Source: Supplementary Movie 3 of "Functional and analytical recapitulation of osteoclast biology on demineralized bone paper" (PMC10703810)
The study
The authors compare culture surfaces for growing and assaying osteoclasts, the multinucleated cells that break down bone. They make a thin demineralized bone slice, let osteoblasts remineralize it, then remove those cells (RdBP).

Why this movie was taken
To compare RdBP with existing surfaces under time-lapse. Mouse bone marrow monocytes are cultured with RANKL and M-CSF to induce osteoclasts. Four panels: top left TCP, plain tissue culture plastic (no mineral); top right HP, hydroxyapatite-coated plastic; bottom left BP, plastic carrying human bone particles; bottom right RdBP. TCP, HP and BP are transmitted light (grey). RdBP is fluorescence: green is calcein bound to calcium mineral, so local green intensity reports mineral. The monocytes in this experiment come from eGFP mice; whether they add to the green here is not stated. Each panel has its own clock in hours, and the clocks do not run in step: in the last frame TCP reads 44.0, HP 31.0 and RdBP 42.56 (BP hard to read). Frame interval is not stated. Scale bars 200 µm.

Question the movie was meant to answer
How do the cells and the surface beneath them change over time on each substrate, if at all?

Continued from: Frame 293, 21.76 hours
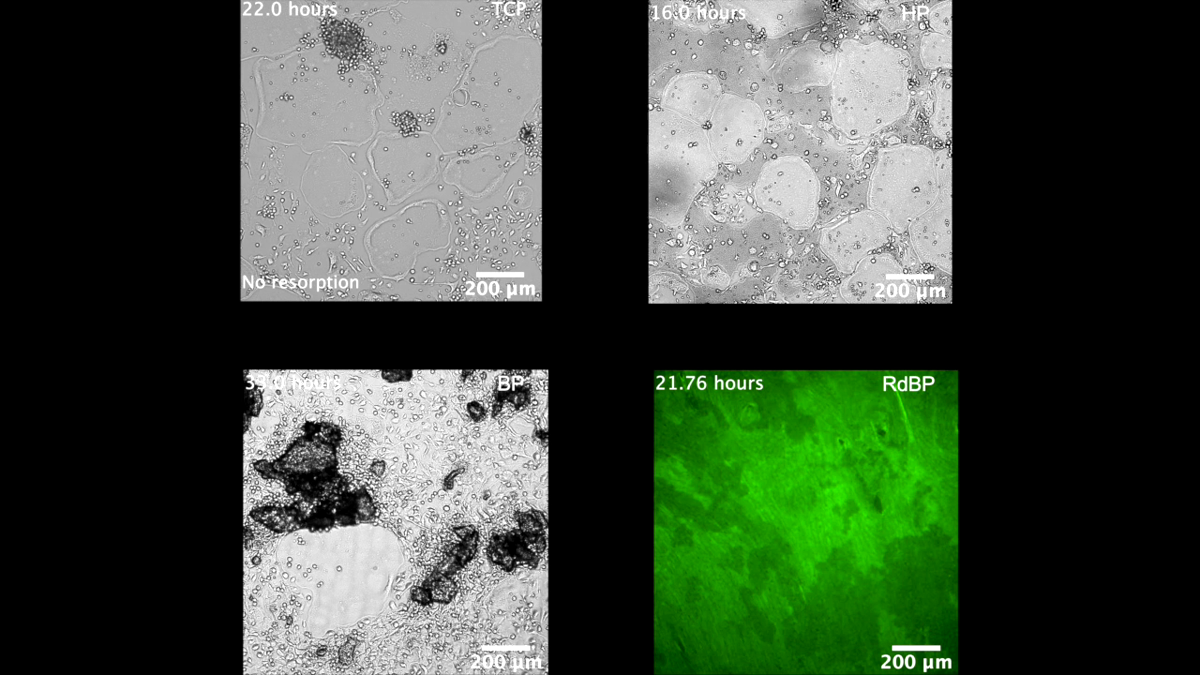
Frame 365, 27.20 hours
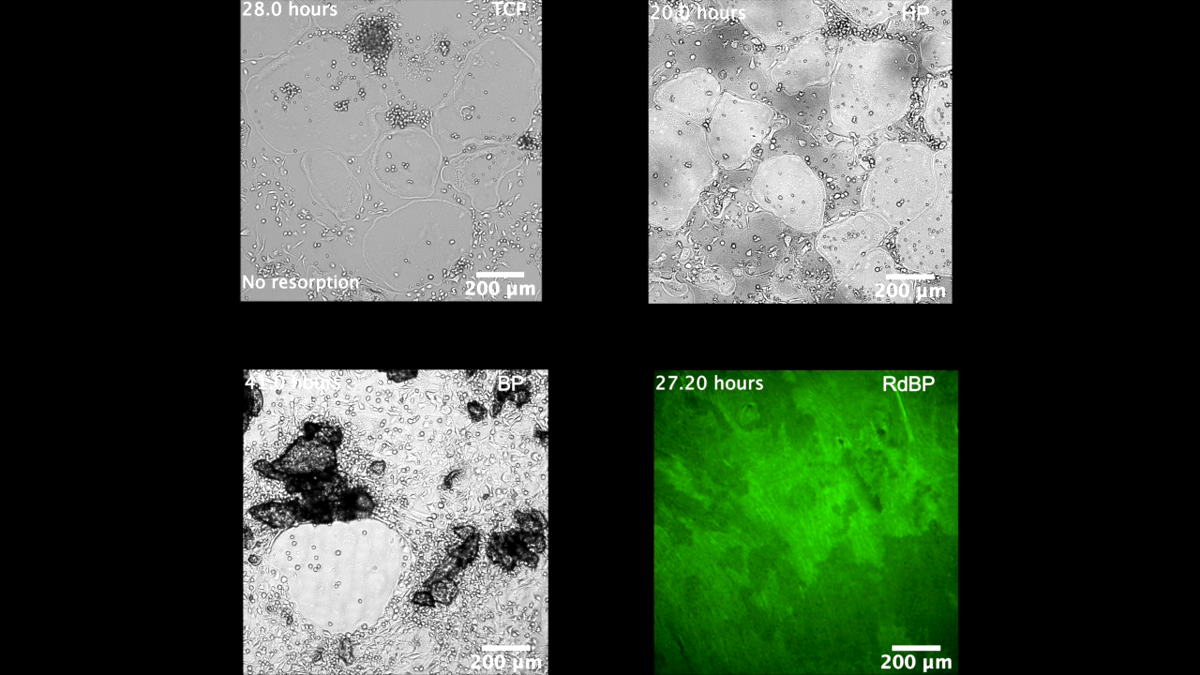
Osteoclasts on RdBP probably continue to widen the large resorption fields on the lower right, but much more slowly, at about a fifth of the preceding rate. The bright strip between the two fields is mostly consumed by about 24 hours, so they merge, and the calcein-poor area spreads below the bright central tongue. The whole layer also dims slightly, so bleaching or focus may contribute; only the displaced borders support dissolution, and the cells remain unseen.

On plastic, osteoclasts reverse their earlier retraction. The lower sheet expands into a smooth oval roughly 450 µm wide, and the upper-left sheet broadens as their folded rims flatten. The lower-left sheet first spreads, then draws in, so neighbours are not synchronized.

On hydroxyapatite, the central osteoclast keeps enlarging toward the lower right, and its upper-left neighbour pushes out into an angular corner lined by small elongated cells. Pale ground advances with the cells and little reverts to grey.

Among the particles, the giant osteoclast's lower end tapers, then rounds out again against an unchanged large block. A slender fragment and a rounded one nearby keep shrinking, probably through resorption, though turning on edge could mimic it.

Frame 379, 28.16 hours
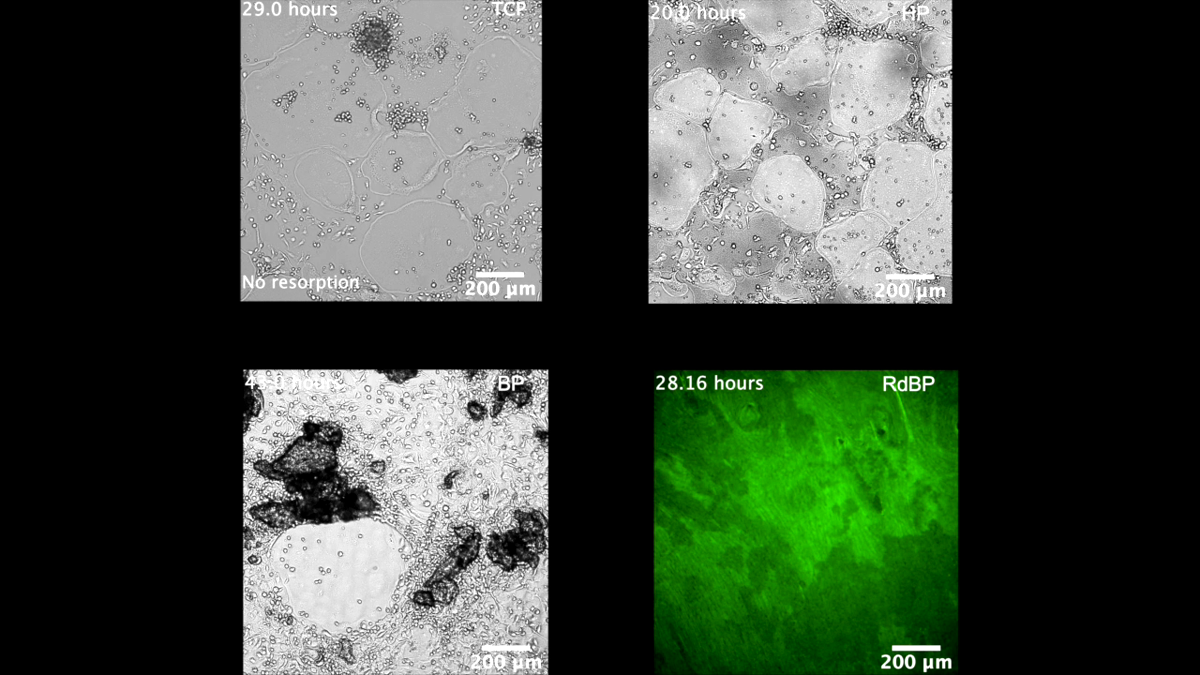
Osteoclasts on plastic keep redistributing their spread area, and neighbours again move out of step. Over one hour the narrow lower-left sheet broadens into a rounder form, while the right-hand sheet draws its ragged edge into a smaller, rounder outline. A thick folded ridge now runs from the central osteoclast along the right-hand one's upper side, probably slack membrane gathered as adhesions release and actomyosin pulls the edge in. The large lower sheet holds its oval, so this is local edge control, not a culture-wide contraction.

Among the particles, the giant osteoclast draws in slightly at both flanks but stays moulded against bone whose outline is unchanged.

On RdBP, about an hour brings no measurable advance of the calcein-poor borders, consistent with slow resorption fronts. Calcein contrast recovers slightly, which bleaching would not do, so focus or illumination probably contributed to the earlier overall dimming. Hydroxyapatite is shown at an unchanged time point.

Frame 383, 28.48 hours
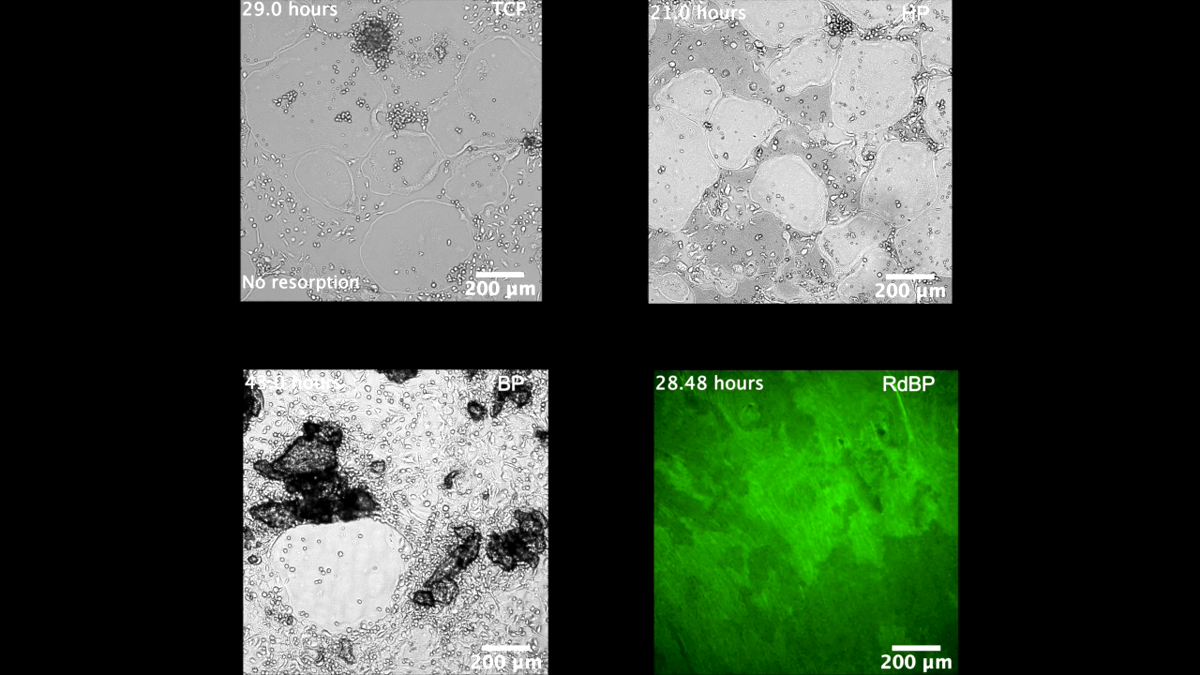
Osteoclasts on hydroxyapatite continue to adjust their edges during the one hour that panel advances, with no sign of fusion. The lower-right osteoclast, just below the central one, redraws its flank behind a thicker folded rim, while the central osteoclast and the upper-left group largely hold position. This mix fits local actin protrusion and actomyosin retraction, not a culture-wide response. No osteoclast clearly gives up ground: the grey lower corner was already grey an hour earlier.

The dark shadows clear and reveal two kinds of ground between the cells. Most is evenly grey, presumably intact coating, whereas the older patch to the left of the central osteoclast remains pale although only small cells occupy it. The shadows were therefore drifting material, and that patch is probably coating lost before this hour. Mineral beneath the pale osteoclasts still cannot be judged directly.

On RdBP, calcein-poor borders and the ring hold over 19 minutes; slight, broad intensity evening is probably optical, not mineral loss. Plastic and bone particles are shown at unchanged times.

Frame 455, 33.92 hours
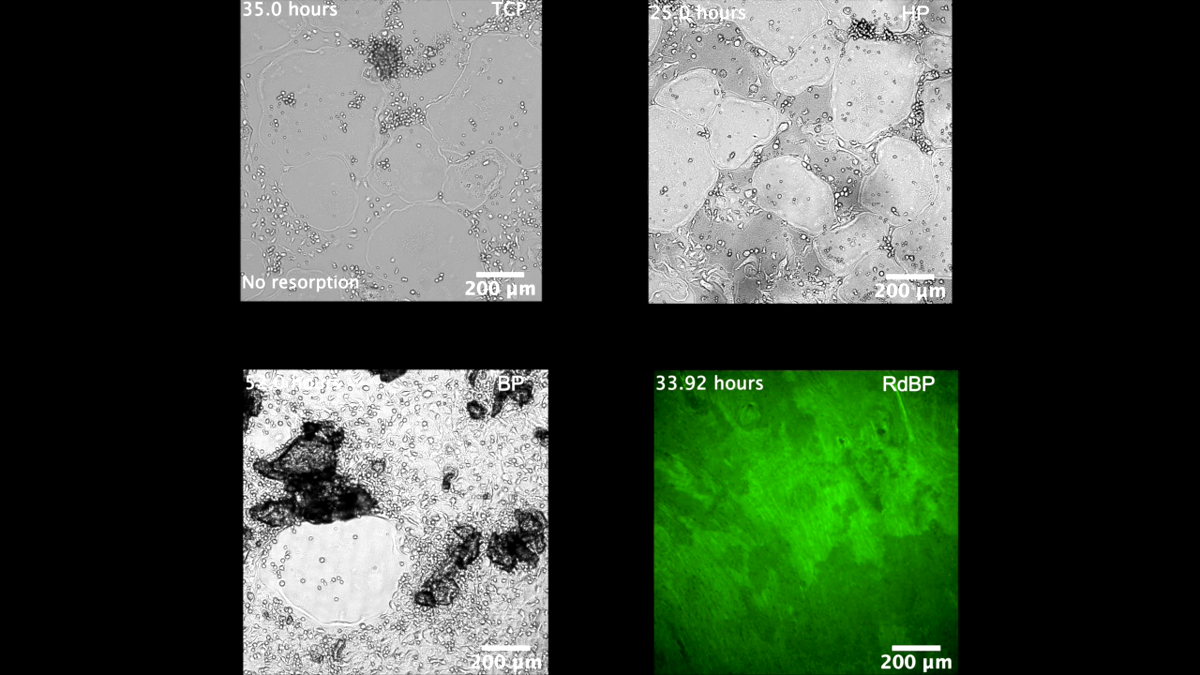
Osteoclasts on RdBP have almost stopped resorbing sideways. Over more than five hours, long enough for earlier fronts to advance by tens of micrometres, the large calcein-poor field and the mottled area between the gaps barely change their borders; new loss is only a few per cent of its earlier rate. The osteoclasts may be relocating, pausing or dying, but they remain unseen, and deepening within already dim areas could be missed.

On plastic, osteoclasts keep remodelling. The lower-left one progressively spreads from a narrow, folded form into a broad, thin-edged sheet. The right-hand one first rounds up behind a ridge, then only partly relaxes, keeping a ragged, granular border. The upper monocyte cluster loosens, shedding cells to one side.

On hydroxyapatite, the right-hand osteoclast narrows late, while the central one holds its territory; passing shadows hide part of the ground beside them.

Among the particles, the giant osteoclast shifts its edges modestly. The slender fragment curls and shortens and small fragments below the giant keep fading while the largest blocks hold their outlines, so resorption of the thinnest bone is likely, though fragments that turn or move could look smaller.

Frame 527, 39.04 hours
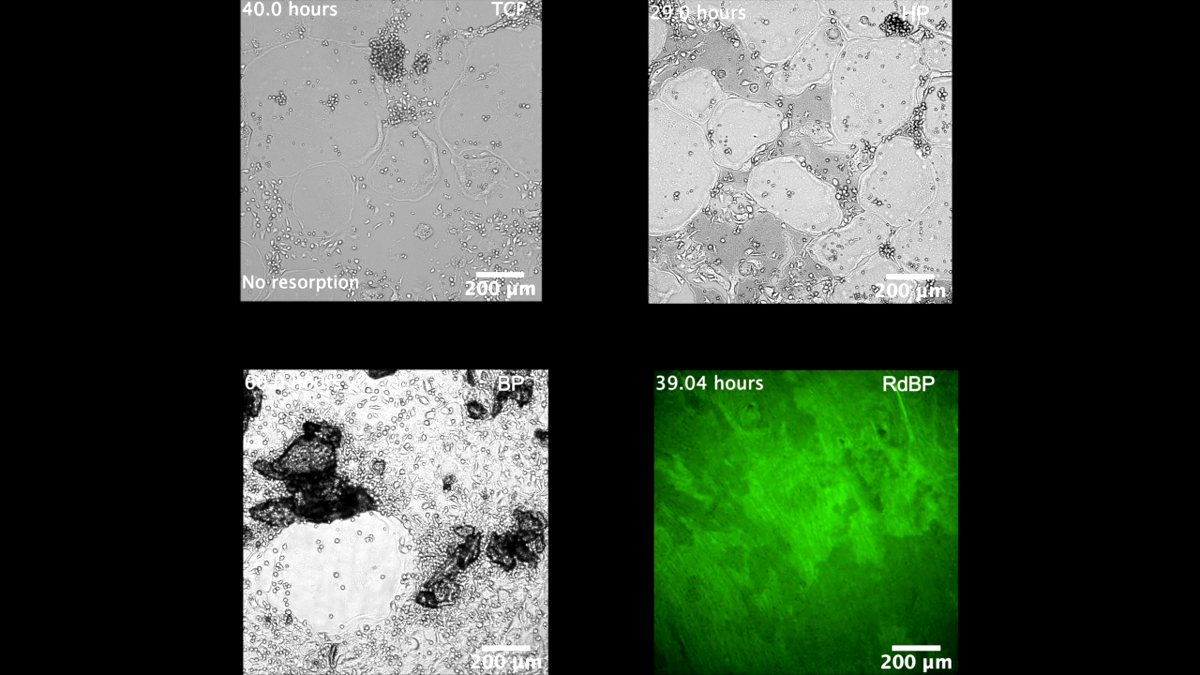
Another osteoclast on plastic is lost. The large lower one, spread nearly 450 µm wide at 35 hours, breaks its margin at 36 and by 37 leaves only a compact body within its former territory, among scattered small cells. Like the upper giant that broke down between 16 and 19 hours, it probably detached or died; in other work, mature osteoclasts are short-lived and often die by apoptosis. The central osteoclast also draws in behind thick rims, and monocytes shed beside the main aggregate condense into a second one.

On hydroxyapatite, large osteoclasts survive and keep reshaping. The central-left one retracts its pointed edge into a rounder form, while the right-hand one fills out. As shadows clear, most ground between cells looks evenly grey, but small patches without an osteoclast remain pale, probably dissolved coating.

Among the particles, the giant osteoclast's rim becomes indistinct and scalloped; it may be thinning. The slender bone fragment nearby is reduced to a small clump, and a small one below the giant almost disappears.

On RdBP, calcein-poor borders barely move over five more hours. This supports a real slowdown in lateral resorption, though deepening could be missed.

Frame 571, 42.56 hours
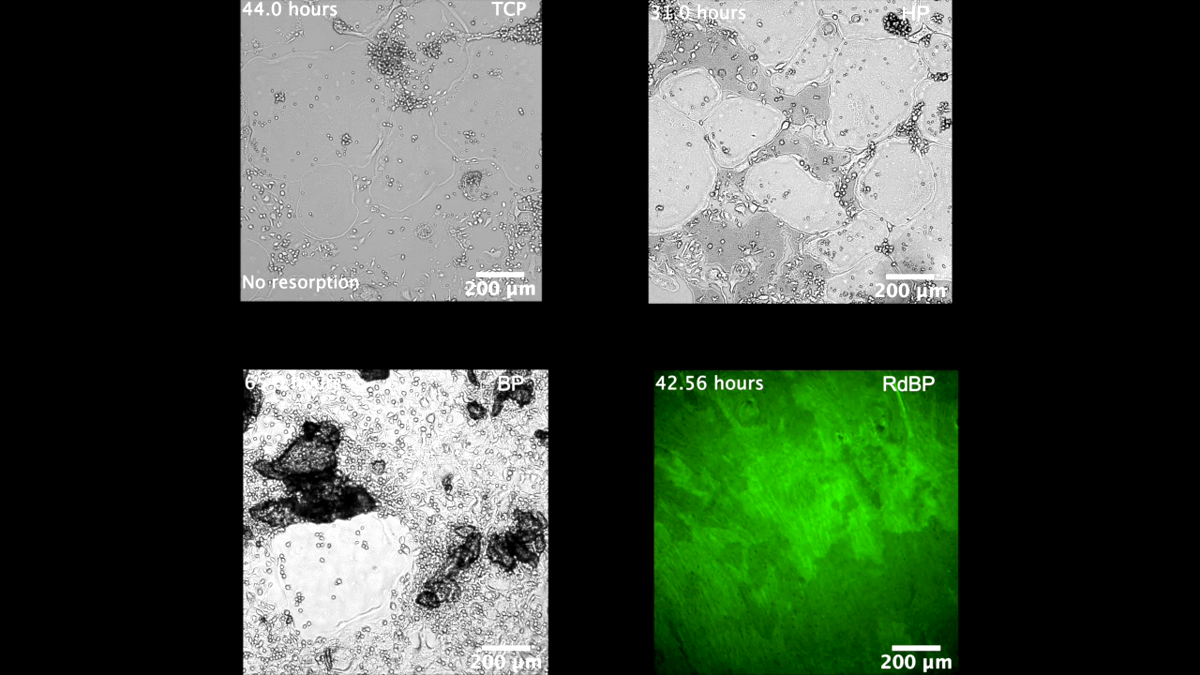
A third osteoclast on plastic fails: the right-hand one, already ragged and granular, shrinks from 42 hours and by 44 is a compact, rough body. Like the earlier collapses, this suggests detachment or death. Survival still differs between neighbours, since the central osteoclast re-spreads as its thick rims unfold. The upper monocyte aggregates loosen.

On hydroxyapatite, large osteoclasts mostly hold their territories. A small angular one near the centre withdraws into ragged strands, while a frothy cell mass on the old pale patch beside the large left-hand sheet disperses into smaller bodies, possibly a dying osteoclast. That patch stays pale without a covering osteoclast, so at least there the coating has probably gone.

Among the particles, the giant osteoclast draws in its lower and right margins, leaving a folded rim that fits contraction of an attached sheet, so it is still alive after 65 hours. The thin bone fragments remain only as remnants beside unchanged large blocks.

On RdBP, calcein-poor borders barely move over three and a half hours, so lateral resorption remains slow. This panel gives the most direct evidence of mineral loss, although still without visible cells.

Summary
M-CSF and RANKL drive monocytes to become osteoclasts, which fuse, spread and, on mineral, normally seal off a zone and acidify it. Fusion was already advanced at time zero on plastic, hydroxyapatite and bone particles. On plastic, giant osteoclasts alternately spread and retracted, out of step with one another, while monocytes gathered into clusters. Three were lost, at about 16-19, 35-37 and 42-44 hours. On hydroxyapatite, compact granular osteoclasts flattened into smooth sheets by 6 hours; pale ground, cells included, rose from about 38% of the field at 3 hours to 73% at 31 and rarely turned grey again. Beside the bone particles, one giant osteoclast spread over plastic for all 65 hours, while several thin bone fragments shrank and large blocks did not. On RdBP, calcein-poor spots appeared within about 2.5 hours, then enlarged and merged at 25,000-29,000 µm² per hour until about 19 hours, probably by acid dissolution. Growth slowed and had nearly stopped by about 26 hours. The responsible cells were never identified.

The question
The movie answers largely, but unevenly. The cells visibly change on the three transparent surfaces: compare 0, 19 and 44 hours on plastic, and 0, 6 and 31 on hydroxyapatite. The surface is clearest on RdBP, where the 0.00, 8.64 and 21.44 hour frames show local mineral loss with lobed borders and bright mineral beside them, while 28.48 and 42.56 show little further spread. Plastic has no mineral to lose. On hydroxyapatite, patches without an osteoclast stay pale throughout, so coating has probably been dissolved there; under the pale sheets it cannot be separated from the cells. Among particles, two fragments lose over half their dark area, probably through resorption, although turning or moving could contribute, and opacity hides the large blocks. RdBP therefore shows the substrate well but not the cells, and the unsynchronized clocks complicate rate comparisons. No cell-free control is shown.

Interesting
The calcein-poor fields on RdBP are fairly even, and their contrast weakens with time: the fields brighten along with the whole layer, which gains about 70% by 23 hours, and by the end match intact mineral at the start. Absolute calcein brightness therefore cannot report depth here. Osteoclasts may strip a thin layer and leave deeper mineral, but rising background from released calcein, eGFP cells or exposure could also contribute. Confidence is low; confocal depth profiles and electron microscopy would test it.

Border advance on RdBP all but stops after about 26 hours. I am fairly confident of the lateral stop but not of its cause: osteoclasts may die, leave or dig deeper. In other work, pit-making osteoclasts stop after a median of 13 hours, whereas trench-makers can continue for days (PMC5482982). Imaging actin and a death marker with calcein, and adding fresh osteoclasts or RANKL late, would separate these.

Osteoclasts on plastic collapse one by one, the first by 19 hours, while the large ones on hydroxyapatite persist through 31. Mineral might prolong survival, yet the giant osteoclast spread on plastic beside bone lasts 65 hours, so bare plastic alone is not fatal. With so few cells and no known culture age, confidence is low. Matched-duration imaging with a caspase reporter would test it.

